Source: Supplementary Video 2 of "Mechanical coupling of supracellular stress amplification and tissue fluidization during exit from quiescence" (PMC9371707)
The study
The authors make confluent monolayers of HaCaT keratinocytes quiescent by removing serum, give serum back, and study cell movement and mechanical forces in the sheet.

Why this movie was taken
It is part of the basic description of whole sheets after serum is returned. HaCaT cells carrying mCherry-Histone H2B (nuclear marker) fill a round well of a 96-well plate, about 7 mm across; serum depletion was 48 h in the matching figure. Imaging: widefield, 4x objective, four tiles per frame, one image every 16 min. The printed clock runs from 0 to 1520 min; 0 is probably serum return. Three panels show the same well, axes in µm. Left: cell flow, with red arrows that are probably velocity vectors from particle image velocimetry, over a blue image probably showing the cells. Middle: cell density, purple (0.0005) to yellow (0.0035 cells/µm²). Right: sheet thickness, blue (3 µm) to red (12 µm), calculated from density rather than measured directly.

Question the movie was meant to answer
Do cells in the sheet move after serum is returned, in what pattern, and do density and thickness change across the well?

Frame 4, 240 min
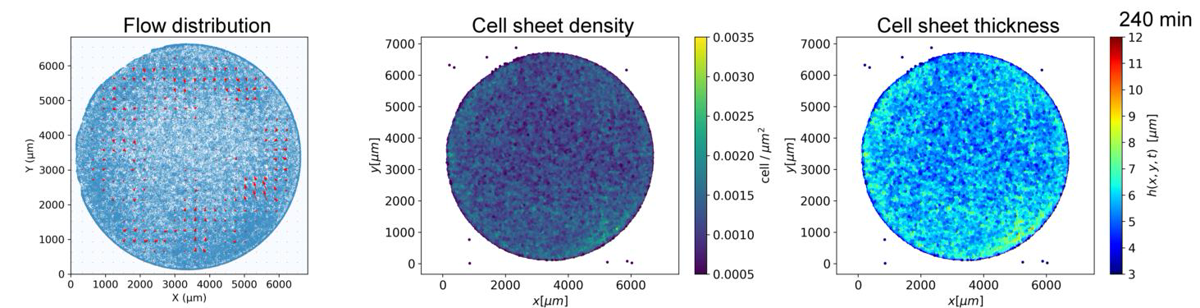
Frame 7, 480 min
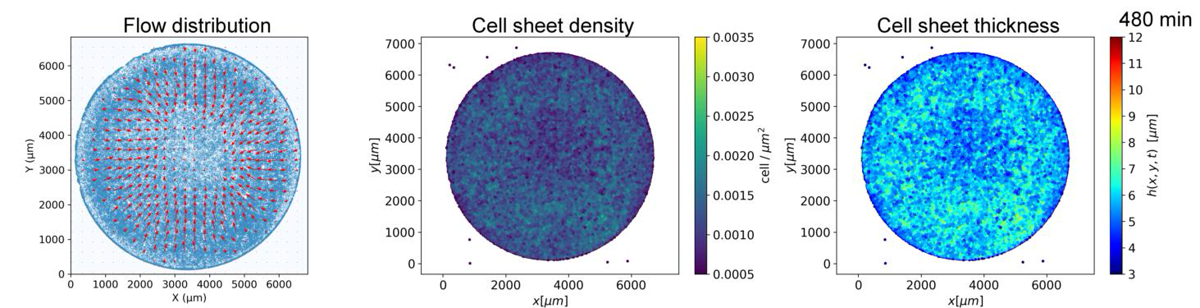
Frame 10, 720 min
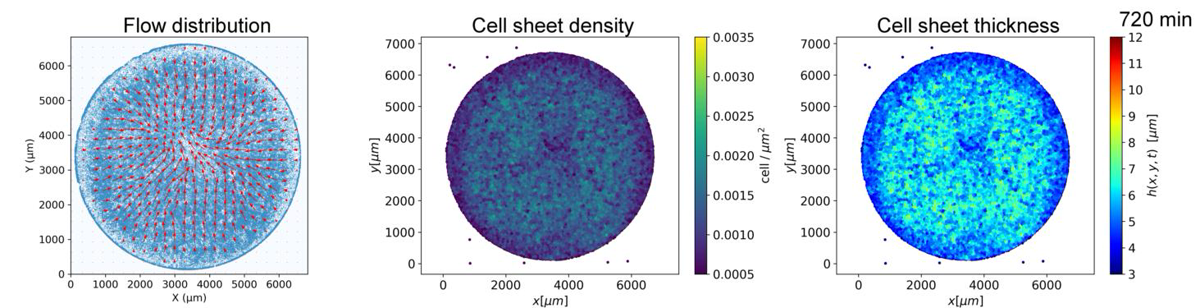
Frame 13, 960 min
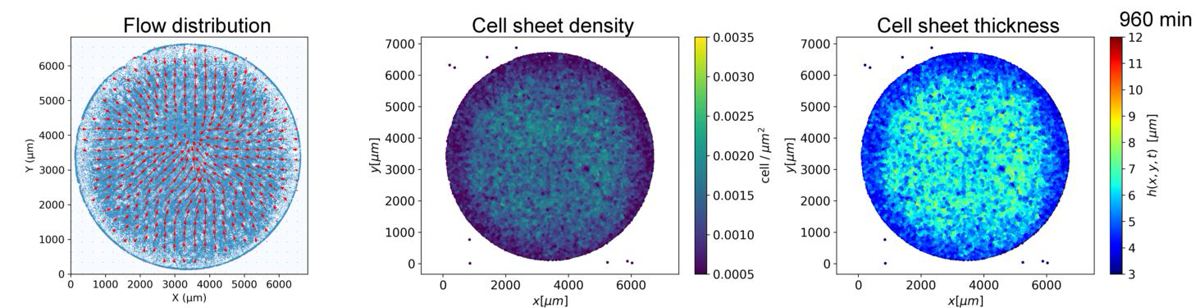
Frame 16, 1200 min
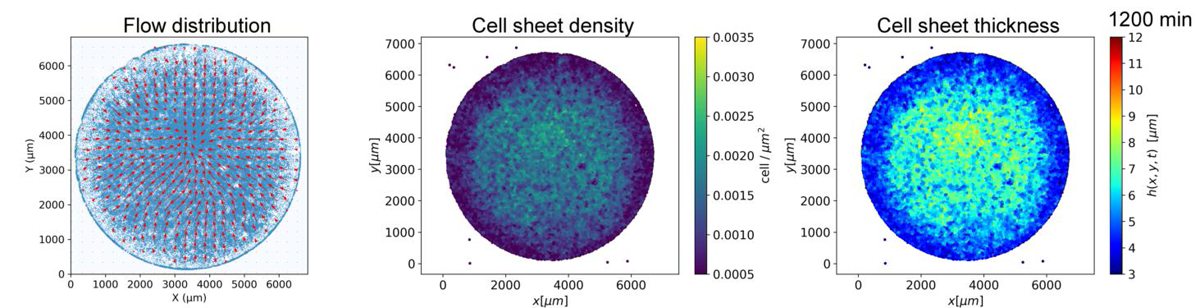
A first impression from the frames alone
The flow overshoots uniform density and inverts the starting gradient. Seen: the sheet starts denser toward the wall and sparse in the centre. By about 640 to 720 min the gradient has reversed, yet inflow continues near its maximum through 960 min and packs the interior further. Inference: if the initial gradient chose the direction, the cells must retain that polarity after the cue has reversed, a form of collective directional memory. Otherwise density never set the direction, and geometry or whole-sheet contraction did. Simple spreading down a crowding gradient predicts that flow stops at uniform density.

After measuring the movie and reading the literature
Skin cells keep flowing inward past even spacing
In a sheet of skin cells given serum back, the slightly crowded rim evens out with the middle by about 8 hours, yet the cells keep flowing inward for the remaining 17 hours of the movie until the centre is the crowded part, so spreading down the crowding gradient cannot by itself explain the flow.

What cannot be tested here comes first: no movie shows a centre-dense sheet or any polarity marker, so neither 'density chose the direction' nor 'cells remembered it' can be decided. One check I could make, whether motion always starts near the wall, failed in one of two wells.

The observation itself holds. In the one well with a density map, the total stays within about 3%, so cells are being moved, not gained. The rim starts 20% denser than the interior, equals it between 400 and 480 min (earlier than the reader thought) and ends at 41% of it. Inward speed at two thirds of the radius is 20 um/h at reversal and 23-24 until 1040 min; about 86% of inward transport comes after reversal. At that radius flow is against the local density gradient in 16 of 16 moving frames, but nearer the centre in only 6 of 11 to 7 of 14, because the core stays sparse until late. The claim belongs to the outer sheet.

The one other restimulated well, in Movie S1, also keeps flowing while brightness moves from rim to centre: 83 of 100 ring-frames show clear inflow, against 0 of 100 in the quiescent and 0 of 100 in the proliferating well. The quiescent well is also rim-bright, so a rim excess alone does not start flow, with the caution that brightness is not a count.

Simple spreading is therefore not sufficient. The reader's larger idea, a directional memory of the first gradient, is one option among several. Serum-driven propulsion or contraction in a cohesive, confined sheet explains persistence without it, and published models of both kinds give inward order. But in this movie motion starts in the outer zone in 12 of 12 sectors, and in Movie S1 it starts in the inner half in 6-7 of 8. I therefore withdraw my earlier claim that the boundary sets the direction. The difference might reflect starting density, but two wells with different readouts cannot show that.

The source paper plots this well at 0 and 23 h and shows speed peaking near 15 h in eight wells, lasting beyond 25 h. Its follow-up, PMC11023523, reports that inward flow builds the radial gradient and reverses only late, with ordering always from the edge. Persistent inflow is known; the reversal time, the uphill share and the mixed onset are small additions.

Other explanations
1. Initial rim crowding chose the direction, and polarity then kept it (the reader's memory branch). For: the starting gradient has the right sign in both restimulated wells; the well with a clear rim excess starts outer-first and the one with a weaker brightness excess starts inner-first, which would fit a density effect on onset (n=2, different readouts); the densest sectors lose most (Spearman 0.65-0.69, 12 sectors). Against: that falls to 0.41-0.47 (not significant) without two sectors and 0.18-0.27 without three; the sparser sectors also flow inward; a rim-bright quiescent well does not move. About 15%.
2. Passive spreading down density alone. It cannot build and steepen a central peak (inference), and outer flow is uphill for 17 h. Under 3% as the whole cause; it may add to the first hours and to filling of the core.
3. Central contraction pulling the rest. Against in this movie: the core moves last. For in Movie S1: the inner half moves first and the outer follows about 80-200 min later in most sectors. Open as a contribution; I rejected it too firmly at first.
4. Artefact (colour scale, lighting, lost nuclei where dense). Total conserved to 3%; PIV on raw nuclei in S1 finds inflow, with ring medians of 0.6 um/h or less in the quiescent control. About 2%.
5. Uneven proliferation. Total nearly constant; the paper puts the mitotic surge at 24-30 h. Under 2%.

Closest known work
Nearest: PMC11023523 (opened in part; Sci Adv 2024, same cells and wells, 72 h starvation). Same: inward flow that builds a radial density gradient, direction kept until a late reversal (Fig. 6A, 14.5 vs 41.1 h, 8 wells), square-well and scratch tests, an aligning elastic model. Differs: it follows direction and defects; it says ordering 'consistently propagated from the edges to the center', which this movie matches and the S1 well here does not (onset of inward speed, not the same measure as order). Left as new: only the time at which a starting rim excess inverts, the uphill share, and the mixed onset order in two wells. PMC9371707 (source, opened): same well and end states. PMC6131553 (opened by keyword): same restimulated sheets, self-propelled Vicsek-like alignment; no gradient inversion in the passages read. PMC5990758 and PMC13494834: abstracts only, free-edge waves and memory of confinement pressure.

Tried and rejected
Went against my reading: edge-first onset failed in Movie S1, where inner rings pass 8 um/h at 192-247 min and outer rings at 326-329, inner-first in 6-7 of 8 sectors. My first report called the wall the likely direction setter and missed this; withdrawn. The inner rings are uphill in only about half of frames. Arrow area does not confirm the late slowing from conservation. The S1 mid-radius uphill count is weak (9/16, 10/16).
Dropped: the sector link between initial density and loss (rests on 2-3 sectors); the overall speed-gradient correlation (rho -0.21, points not independent). Failed or discarded runs: misplaced colour bar, library error. The arrow half-max at 0.8-0.95 R (378 min) is later than at 0.6-0.8 R (282), so motion begins just inside the rim, not at the wall itself. The front speed of about 240-275 um/h is from one well only.

